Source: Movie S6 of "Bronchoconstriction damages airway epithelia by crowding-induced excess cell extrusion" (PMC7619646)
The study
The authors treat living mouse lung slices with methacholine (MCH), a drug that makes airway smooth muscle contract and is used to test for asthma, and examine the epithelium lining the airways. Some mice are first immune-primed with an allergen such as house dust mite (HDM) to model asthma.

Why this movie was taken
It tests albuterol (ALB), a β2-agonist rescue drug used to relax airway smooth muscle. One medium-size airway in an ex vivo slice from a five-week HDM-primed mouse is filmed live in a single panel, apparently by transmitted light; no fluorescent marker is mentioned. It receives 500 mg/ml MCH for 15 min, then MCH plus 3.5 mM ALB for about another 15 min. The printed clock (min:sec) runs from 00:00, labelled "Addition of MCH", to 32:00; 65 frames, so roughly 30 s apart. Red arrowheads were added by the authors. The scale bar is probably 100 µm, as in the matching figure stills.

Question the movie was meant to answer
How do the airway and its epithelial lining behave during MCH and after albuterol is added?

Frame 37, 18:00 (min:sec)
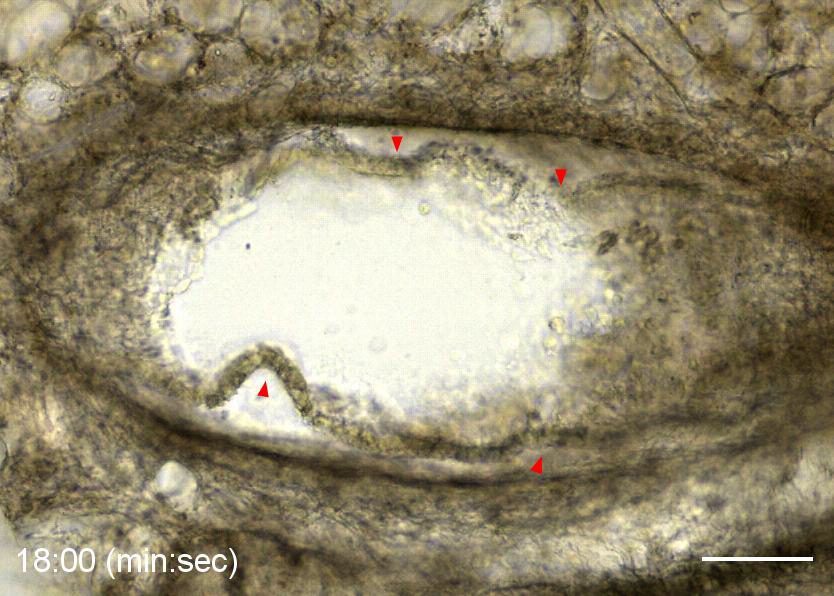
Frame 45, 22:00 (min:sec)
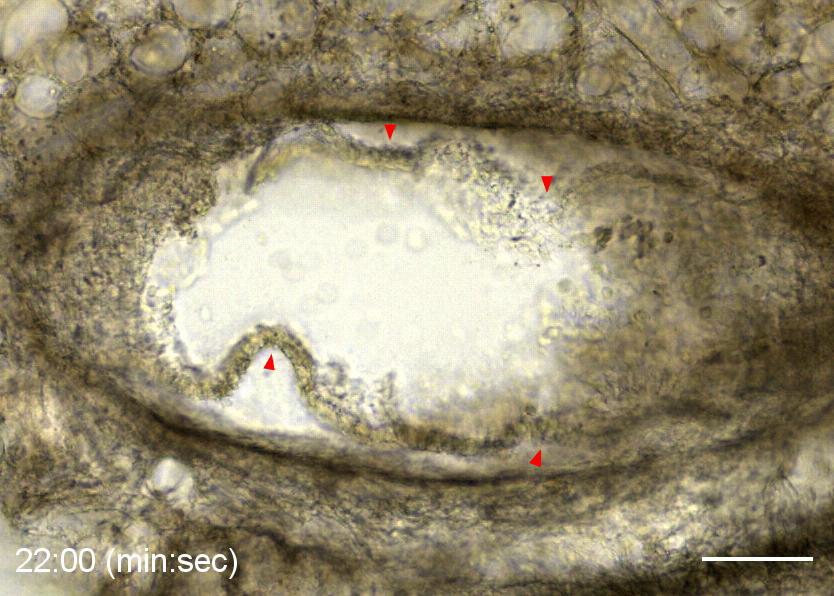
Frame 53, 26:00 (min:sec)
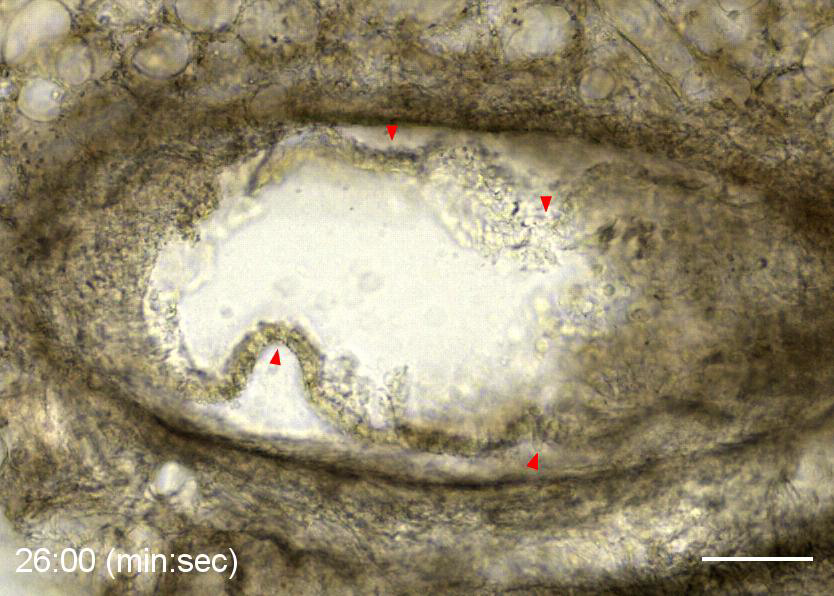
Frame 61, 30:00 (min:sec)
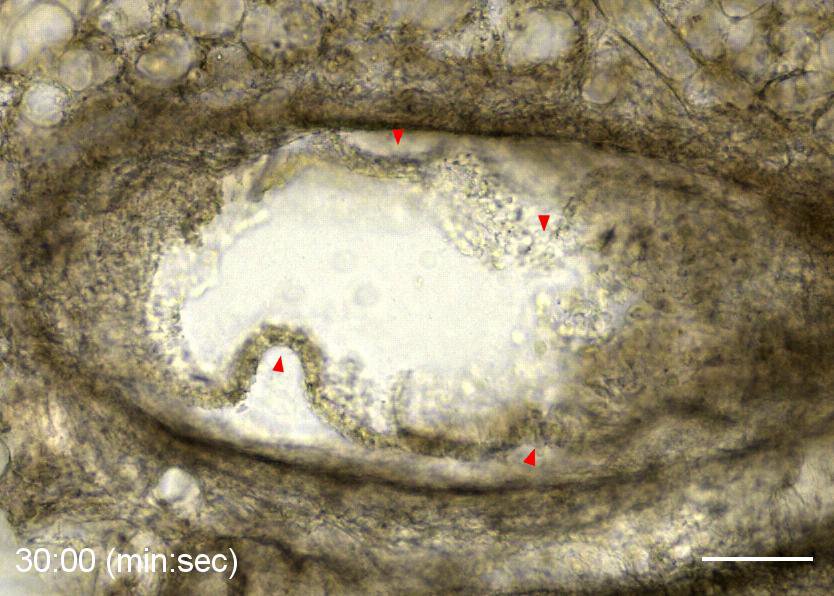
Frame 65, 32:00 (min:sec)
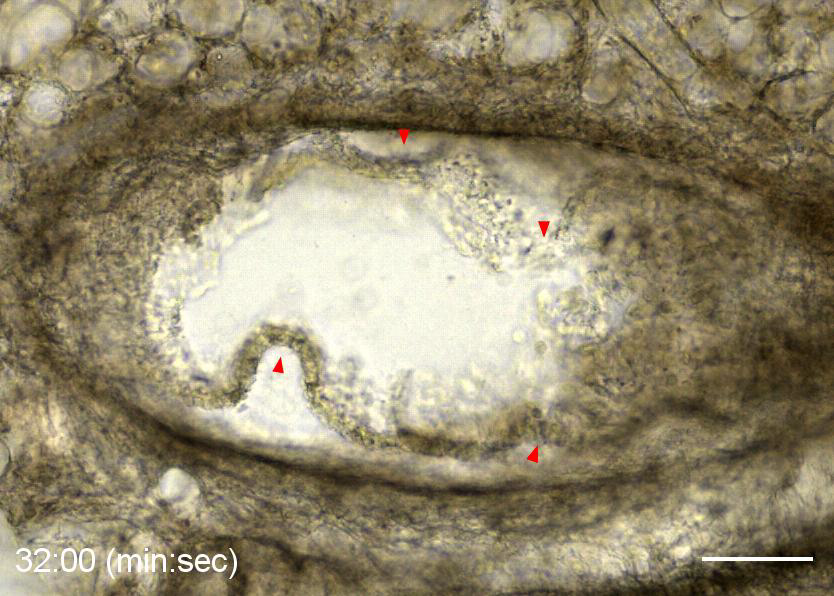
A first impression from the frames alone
Peeling continues after albuterol, slows to a plateau, and does not reverse. Seen: the space beneath the arch deepens from about 55-60 µm at 18:00 to about 75 µm at 22:00 and 80-85 µm by 26:00, then holds. Established: β2 signalling opposes muscle contraction. Inference: the plateau could mean falling tension, balanced fluid pressure or exhausted slack. Ring width never changes, so peeling and muscle tone appear uncoupled here. cAMP effects on epithelial ion transport or cell shape are another, untested possibility.

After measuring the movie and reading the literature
One lifted airway fold grows, then stops
In one mouse airway, one lifted fold of lining was much larger after the drug change, kept growing for about ten minutes in albuterol plus methacholine, then levelled off without settling back.

One fold of lining in one airway keeps lifting after albuterol is added, then nearly stops, and it does not settle back. The tests that could say why (methacholine swapped for fresh methacholine, methacholine alone for the full time, an osmotic control) are not among the movies, so what follows about cause is inference.

The pocket under the arch grows from about 2,640 µm² at 17:00 to 5,910 at 27:00 and 5,991 at 32:00, and its height from 59 to 99 µm. The time constant is 4-5 min at three thresholds; the arch's upper edge gives 3.6 min. Drift does not explain it, since measures are wall-relative and drift settled by 20:00 while growth continued. Only this site, 1 of 4 marked, was measured. Across the airway the top pocket does not clearly deepen, by eye, while the upper-right flap moves inwards. The claim therefore covers the arch, not the opposite lining.

Two points change the reading. First, the pocket about triples between 14:30 and 17:00, across the black frames when the bath was changed, after slow growth in methacholine. Focus changes there too, so the size of this step is approximate. The albuterol-phase curve may be the tail of an event that began at or near the exchange. Secondly, ring height rises only 1-2% in albuterol in 4 of 6 columns, and lung landmarks stay the same distance apart, but 2 of 6 columns rise 5-7%. I suspect tracking error in those two without having proved it. During methacholine the ring widened about 15%, so in this view the airway did not narrow. Calibre is not force, and the long axis was not measured; uncoupling of peeling from muscle tone is not shown.

The paper already states the main result: lining detaches, stays buckled and is not rescued by albuterol. It ties this to muscle that "sprang open"; most of my columns show little opening, but the hidden two minutes remain. The time course and plateau are absent from the passages read. The Fig. 1 images were not available here, only the legends.

A loosened sheet relaxing into a deeper fold is my best explanation, at about 40%. The authors' account (25%) and osmotic lift (20%; the dose is roughly 2.5 M) remain serious. S7 and S8, one slice with gadolinium, look worse after the bath change by eye. Three methacholine-only movies show no such arch, but none has a bath change. Published slice work reports partial albuterol relaxation, less at the higher methacholine dose. What is left as new is small: the kinetics of one arch.

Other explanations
1. Authors' account: muscle springs open with albuterol and the buckled lining stays behind. About 25%. For: text and Fig. 1F legend; 2 of 6 columns widen 5-7% in albuterol; opening could fall in the black frames or along the unmeasured long axis. Against: 4 of 6 columns widen only 1-2% and landmarks stay 455 px apart; across the gap two columns change under 1% (342 to 344, 351 to 354 px); the ring had not narrowed in MCH.
2. Osmotic or fluid-driven lift. About 20%. For: 500 mg/ml MCH chloride (about 196 g/mol) is about 2.5 M by calculation; the pocket looks clear; tissue spacing grew 11% after adding MCH. Against: MCH is nominally unchanged at the exchange; no such arch in S3.
3. Albuterol/cAMP acting on the epithelium, or limiting damage. About 10%. No movie separates it from time or exchange.
4. Focus or drift artefact for the whole effect. About 5%. Against: sharp outline, wall-relative measures, drift settled while growth continued. Focus may inflate the 15-17 min step.

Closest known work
PMC7619646 (source; opened in passages) is nearest: same movie, continued detachment and persistent buckling stated. Left as new: only the kinetics of one arch, the step across the exchange, and weak ring opening in most columns.
PMC3995634 (opened in passages): albuterol only partly relaxes MCh-contracted mouse small airways, less at 300 than 100 nM. Same: limited β2 relaxation. Differs: nM doses; no detachment in the passages read.
PMC4989902 (abstract only): strain mapping of slices under 10^-4 M MCh and relaxing drugs; no detachment in the abstract opening.
PMC10041104 (abstract only): buckling and delamination of adhesive films; physical analogue.

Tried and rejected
- Per-column gap depth and basal-edge tracking (tau 3.1 min) were disturbed by the red arrowhead; replaced by a pocket mask with the arrowhead filled in. Frames where it failed were dropped.
- Patches over the clock text in a check (lower alveolus; some early MCH patches) locked onto the text; redone in a check.
- Arch width below the apex jumped between cell clumps, so narrowing is by eye only.
- Ring at x=420, frame 31 (326 px) looks like band-switching. The x=400 and x=460 rises in a check are suspected to be, but are reported as counter-evidence.
- Landmark starts were placed by hand on each side of the gap, so their spacing across the gap was not tracked.
- Opposite lining and S7/S8 pockets were not quantified. A search by PMC id returned nothing.

